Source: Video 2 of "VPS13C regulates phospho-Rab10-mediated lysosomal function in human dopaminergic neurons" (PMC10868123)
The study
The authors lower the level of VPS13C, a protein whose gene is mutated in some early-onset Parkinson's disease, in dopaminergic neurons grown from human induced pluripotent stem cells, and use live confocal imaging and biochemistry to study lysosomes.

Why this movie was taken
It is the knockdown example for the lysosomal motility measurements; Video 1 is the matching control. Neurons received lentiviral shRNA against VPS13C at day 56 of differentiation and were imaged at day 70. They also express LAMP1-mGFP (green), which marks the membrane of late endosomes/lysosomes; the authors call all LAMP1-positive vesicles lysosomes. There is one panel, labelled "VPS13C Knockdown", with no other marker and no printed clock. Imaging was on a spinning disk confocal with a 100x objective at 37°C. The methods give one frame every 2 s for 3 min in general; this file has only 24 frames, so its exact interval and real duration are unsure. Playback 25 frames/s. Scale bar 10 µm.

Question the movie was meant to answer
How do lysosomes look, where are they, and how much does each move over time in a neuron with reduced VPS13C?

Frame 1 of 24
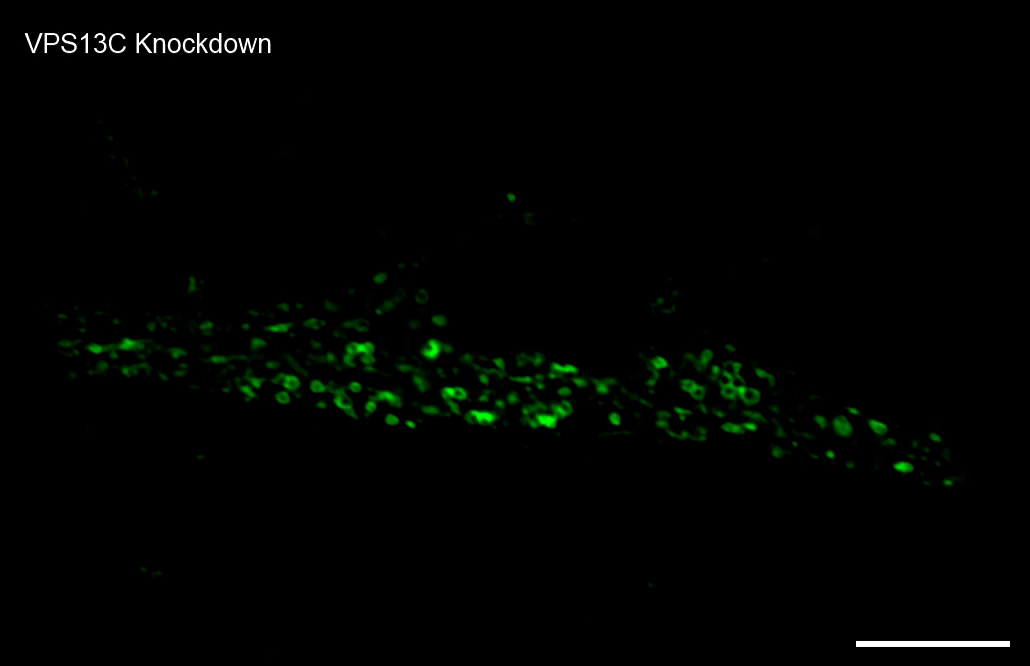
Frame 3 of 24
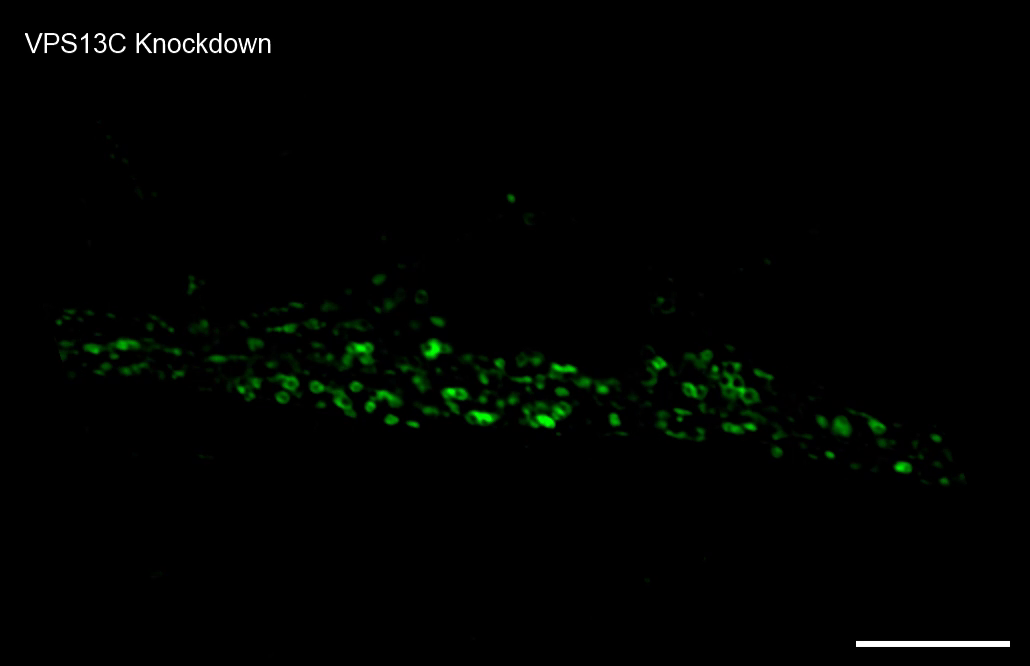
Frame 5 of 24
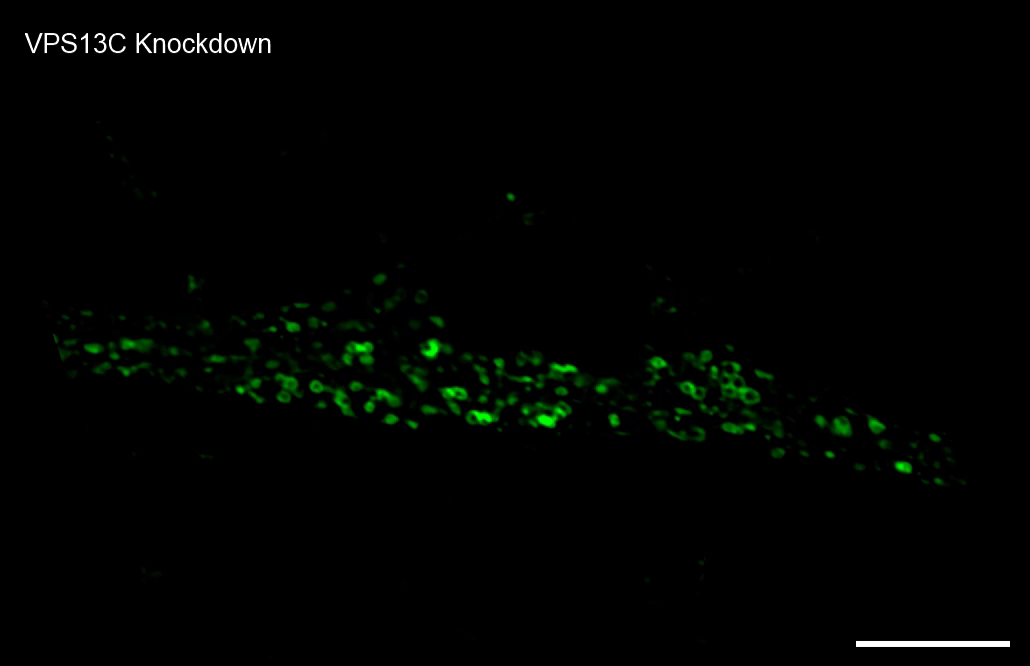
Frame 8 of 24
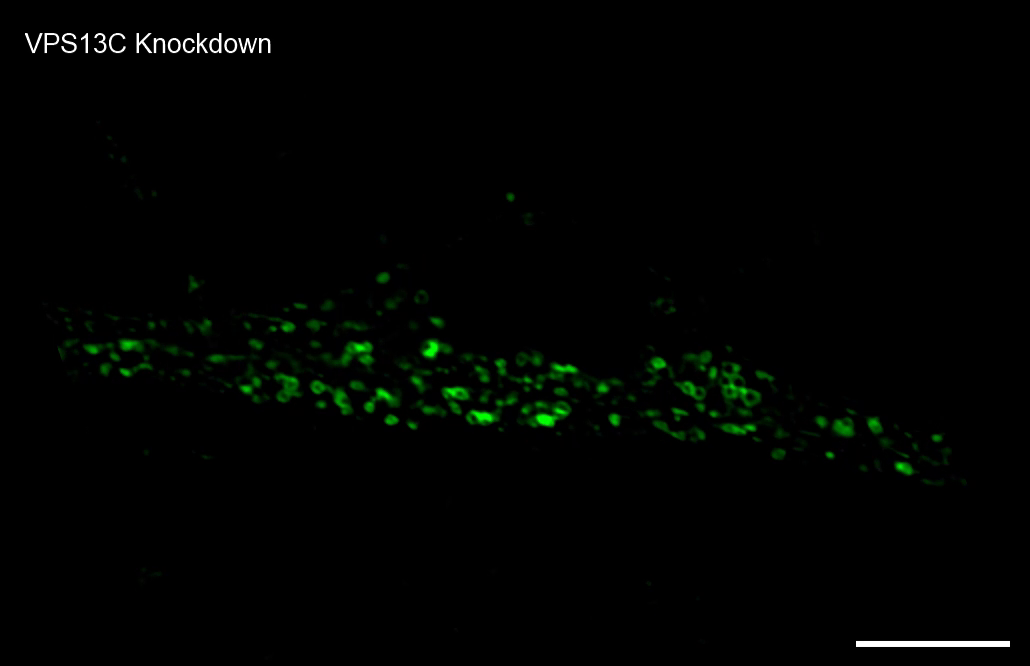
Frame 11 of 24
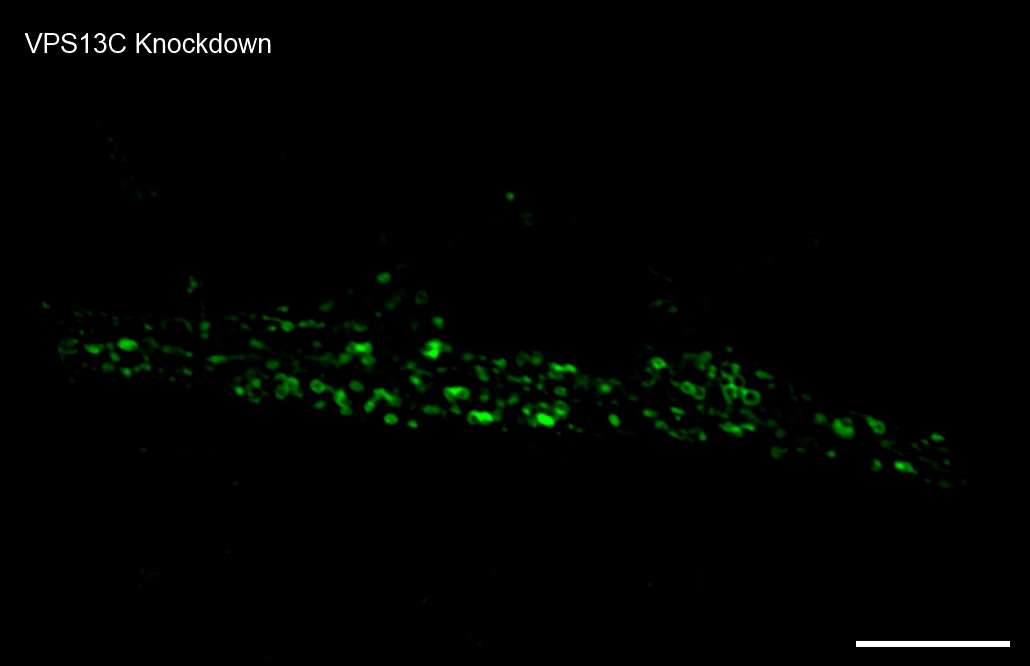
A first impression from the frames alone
The lysosome pattern keeps most of its arrangement for the whole movie, much more than in the control cell. From the earlier summary: the LAMP1 pattern correlates with its first frame at about 0.96 after one frame and 0.74 after 20 frames here, against about 0.82 and 0.25 in the control. The contact sheets agree, since most large rings can be matched by eye from frame 1 to frame 24. Inference: most lysosomes in this cell are in an arrested or tethered state, not merely moving more slowly. Known: motor recruitment and ER contacts both set lysosome motility, and VPS13C can link ER to late endosomes, so losing a tether might naively have freed lysosomes; the opposite appearance is worth explaining.

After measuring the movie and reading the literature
Larger lysosomes nearly stand still after VPS13C loss
In the one neuron filmed with reduced VPS13C the larger lysosomes stay almost where they were while those in the one control neuron rearrange, which the paper already plots, although here the stillness includes lysosomes that do not visibly touch another.

The tests that would decide cause cannot be run here: there is one cell per condition, one plane, no ER, mitochondrial or motor marker and no rescue.

What is seen is clear. Lysosomes in the control neuron change places; in the knockdown neuron the larger ones mostly stay. Pattern correlation falls from 0.96 to 0.74 over 23 frames in the knockdown and from 0.80 to 0.25 in the control. Drift, bleaching, saturation and repeated frames do not account for it, and imposed shifts of 0.3-0.5 um lower the measure to 0.61-0.25. Tracks moving over 0.5 um in five frames: 23/138 against 127/235. The overlay of first and last frames shows it directly.

The frame interval is unprinted. A fourfold difference would fit the shortest lags but not the later ones, and Fig. 3 kymographs with 20 s bars show the same contrast.

'Arrested, not merely slower' is not established: halving every control displacement gives nearly the knockdown distribution. 'Most lysosomes' is also too wide. Isolated lysosomes of 0.45-0.7 um behave alike in both cells (4/20 against 3/18), while those of 0.7-1.3 um differ strongly (15/24 against 2/34).

The main result is the paper's own: Fig. 3 C-E in 11 and 13 cells and Fig. S5 H-J with a second shRNA. The published effect, about 1.6-fold in path with overlapping cells, is more modest than pattern persistence suggests; my tracked ratio is about twofold.

The authors place the defect downstream of inter-lysosomal contacts. Wong et al., the nearest outside paper opened, support them: lysosomes move more after untethering. Here, however, touching and isolated knockdown lysosomes of equal size do not differ significantly (p 0.07-0.73 in six comparisons with 7-31 objects per group), and touching control lysosomes still move (5/62 keep place). Small samples could hide a difference, and neighbours out of plane are invisible. About 35% of knockdown lysosomes are in stable L-L contact in the paper. ER and mitochondrial contacts also rise and could hold single lysosomes; this is inference, as is motor loss. Size contributes: lysosomes are enlarged in the knockdown and swelling slows diffusion, though not active transport, in PMC3908945. TH-positive cells also fall, so general stress is not excluded.

A useful next step is to score touching and isolated lysosomes of matched size in 3D, in many blinded cells, with ER and mitochondria labelled and resistant VPS13C restored.

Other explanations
1. Different frame intervals, 7%. For: interval unprinted; the 3 min at 2 s of the Methods does not match 24 frames; at short lag a fourfold change would nearly fit (knockdown MSD at lag 4 0.042, control at lag 1 0.046 um2). Against: it then fails (knockdown lag 19 0.108, control lag 4 already 0.189); equivalent slowing climbs from 4.6 to 15.7-fold; Fig. 3 kymographs attributed to these cells, both with 20 s bars, show the contrast over about 60 s.
2. Larger lysosomes move less. For: the smallest isolated class shows no knockdown effect, and persistence rises with area within the knockdown (rho 0.45). Against as sole cause: at matched 0.7-1.3 um the gap is large, and doubled diameter spared active transport in PMC3908945. Contributor 35%; sole cause 5%.
3. Uniform slowing rather than arrest, 45%. Half-scaled control nearly fits.
4. An unusually still or unhealthy cell. It probably exaggerates the effect: the published mean path falls only from about 2.0 to 1.25 um with overlapping cells. TH-positive neurons are also fewer in the knockdown, so general stress or identity change is untested. Sole cause 5%, since 11 and 13 cells and a second shRNA agree.
5. Tracking bias: losing fast control objects would understate the gap.

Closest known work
PMC10868123 (source, opened): same finding as mean motility. Left over: persistence of the pattern, its size dependence, and the touching-versus-isolated comparison.
PMC9437119 (opened in passages), nearest outside paper: individual lysosomes move more after untethering than in L-L contact (18 events, 7 cells), and mutants with prolonged tethering lower motility; it supports the authors' cause and speaks against my L-L caveat. No VPS13C.
PMC8302662 (opened in passages): somatic ER tubule disruption gives enlarged, less motile neuronal lysosomes; different cause.
PMC3908945 (opened in passages): swollen lysosomes diffuse less, active transport unchanged.
PMC9170524, PMC12081312 (search abstracts only): VPS13C at ER-lysosome contacts; motility not mentioned in the openings seen.

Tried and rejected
Drift, bleaching, saturation, repeated frames: rejected. Single time-rescaling: rejected. Size as sole cause: rejected from 0.7 um up, not below. Dropped: similar run speeds (0.148, 0.144 um/frame) as proof of arrest, since the half-scaled control gives nearly the same because of the threshold. Dropped: 'touching lysosomes are stiller', since size matching within the knockdown cell removes any significant difference. Earlier pooled counts are replaced by single-start-frame counts. Two of five knockdown kymograph lines in a check missed most of the signal and were not used. Not possible here: more cells, 3D, ER/mitochondria/motor markers, rescue.

